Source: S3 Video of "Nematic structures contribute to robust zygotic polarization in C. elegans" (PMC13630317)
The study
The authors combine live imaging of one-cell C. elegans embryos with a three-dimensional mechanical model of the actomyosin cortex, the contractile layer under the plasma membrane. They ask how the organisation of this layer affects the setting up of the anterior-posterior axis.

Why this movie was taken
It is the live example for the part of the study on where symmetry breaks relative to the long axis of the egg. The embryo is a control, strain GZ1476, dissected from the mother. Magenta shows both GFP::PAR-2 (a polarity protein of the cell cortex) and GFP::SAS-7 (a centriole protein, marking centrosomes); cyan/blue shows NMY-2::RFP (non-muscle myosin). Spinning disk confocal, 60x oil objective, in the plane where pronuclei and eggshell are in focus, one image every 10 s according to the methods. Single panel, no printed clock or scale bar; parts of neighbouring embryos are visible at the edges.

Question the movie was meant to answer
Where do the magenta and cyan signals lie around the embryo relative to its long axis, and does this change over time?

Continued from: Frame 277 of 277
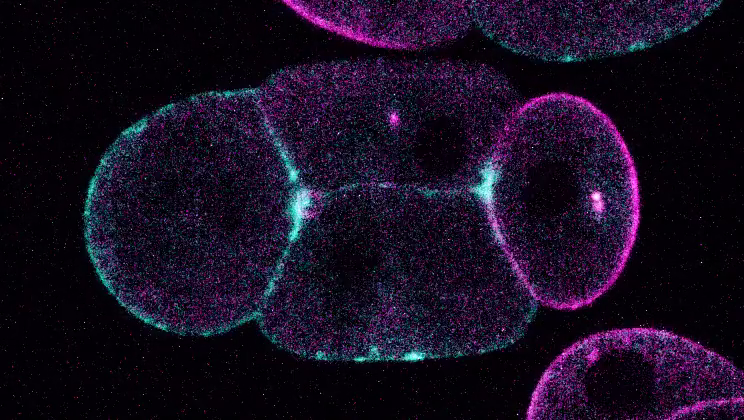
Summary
The zygote turns a local centrosome cue into a body axis through a contractile actomyosin cortex. At the start, NMY-2 surrounded the cell in patches and PAR-2 was faint. The cortex ruffled within the first few minutes. From about 4 min, NMY-2 foci streamed away from one flank, around the nearer pole and up the other flank, while SAS-7 soon marked a centrosome nearly still beneath the first flank. Between about 5 and 10 min, the centrosome and sperm pronucleus slid to the pole opposite the polar body, NMY-2 retreated anteriorly, and PAR-2 formed a posterior cap. Cortical flow, which began first, probably linked these events; mutual exclusion with anterior PARs, known from other work, probably then held the border as contractility fell. The pronuclei met by about 14 min. Their complex then centred and rotated, bringing the centrosome pair nearly lengthwise by 18 min. Stronger posterior pulling, also suggested by the rocking posterior pole, probably displaced the spindle, and division by about 27 min gave larger AB and smaller P1. AB then divided, followed by P1, giving four cells by about 44.5 min. PAR-2 ended mainly in P2 at 46 min.

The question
NMY-2 initially lay around nearly the whole cortex, without an axis (frame 1). Myosin began to clear beside the centrosome, on a flank about two-thirds along the egg (frames 24–32), and the clearing then extended around the nearer pole as the centrosome moved there (frame 36). PAR-2 was first detectable at frames 39–43, around the centrosome when it was already at about 90% of egg length, slightly to its side of the pole; none was detected at the first lateral site. By frames 63–68, PAR-2 covered the posterior and NMY-2 the anterior, with nearly level borders crossing the long axis; frames 92 and 127 show that the alignment lasted. The movie clearly shows an off-axis start becoming pole-aligned, with the lateral stage seen in NMY-2 more than in PAR-2. Weak early PAR-2, focus shifts and the touching neighbour could hide an earlier lateral patch. One embryo in section cannot establish the mechanism or how general it is.

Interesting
1. The pseudocleavage fold switched flanks: the initially shallow side folded deepest at about 13 min while the other opened. About four-fifths of the deepening came before the maternal pronucleus moved, so the pronucleus is unlikely to be the trigger; the two sides may instead compete for cortical tension. The order is clear, the cause speculative; volumetric imaging, or local laser cuts on one side, could test it.

2. AB's spindle, the cell contact and the polar body turned in the same sense at about 39–40 min. AB's cortex may rotate as a unit, helping to skew the cells. In other work, the two halves of AB counter-rotate and this chiral flow drives spindle skew [PMC7394549], which a single plane cannot separate from whole-cell turning. Cortical particle tracking in 3D, with and without eggshell compression, would test this.

3. NMY-2 stayed concentrated on the AB–P1 contact, then spread into a wedge that met AB's next furrow at about 42–43 min. The old division site may bias ring closure. The meeting is clear, causation speculative; laser ablation of the deposit, with a midbody marker, could test whether AB's furrow changes.

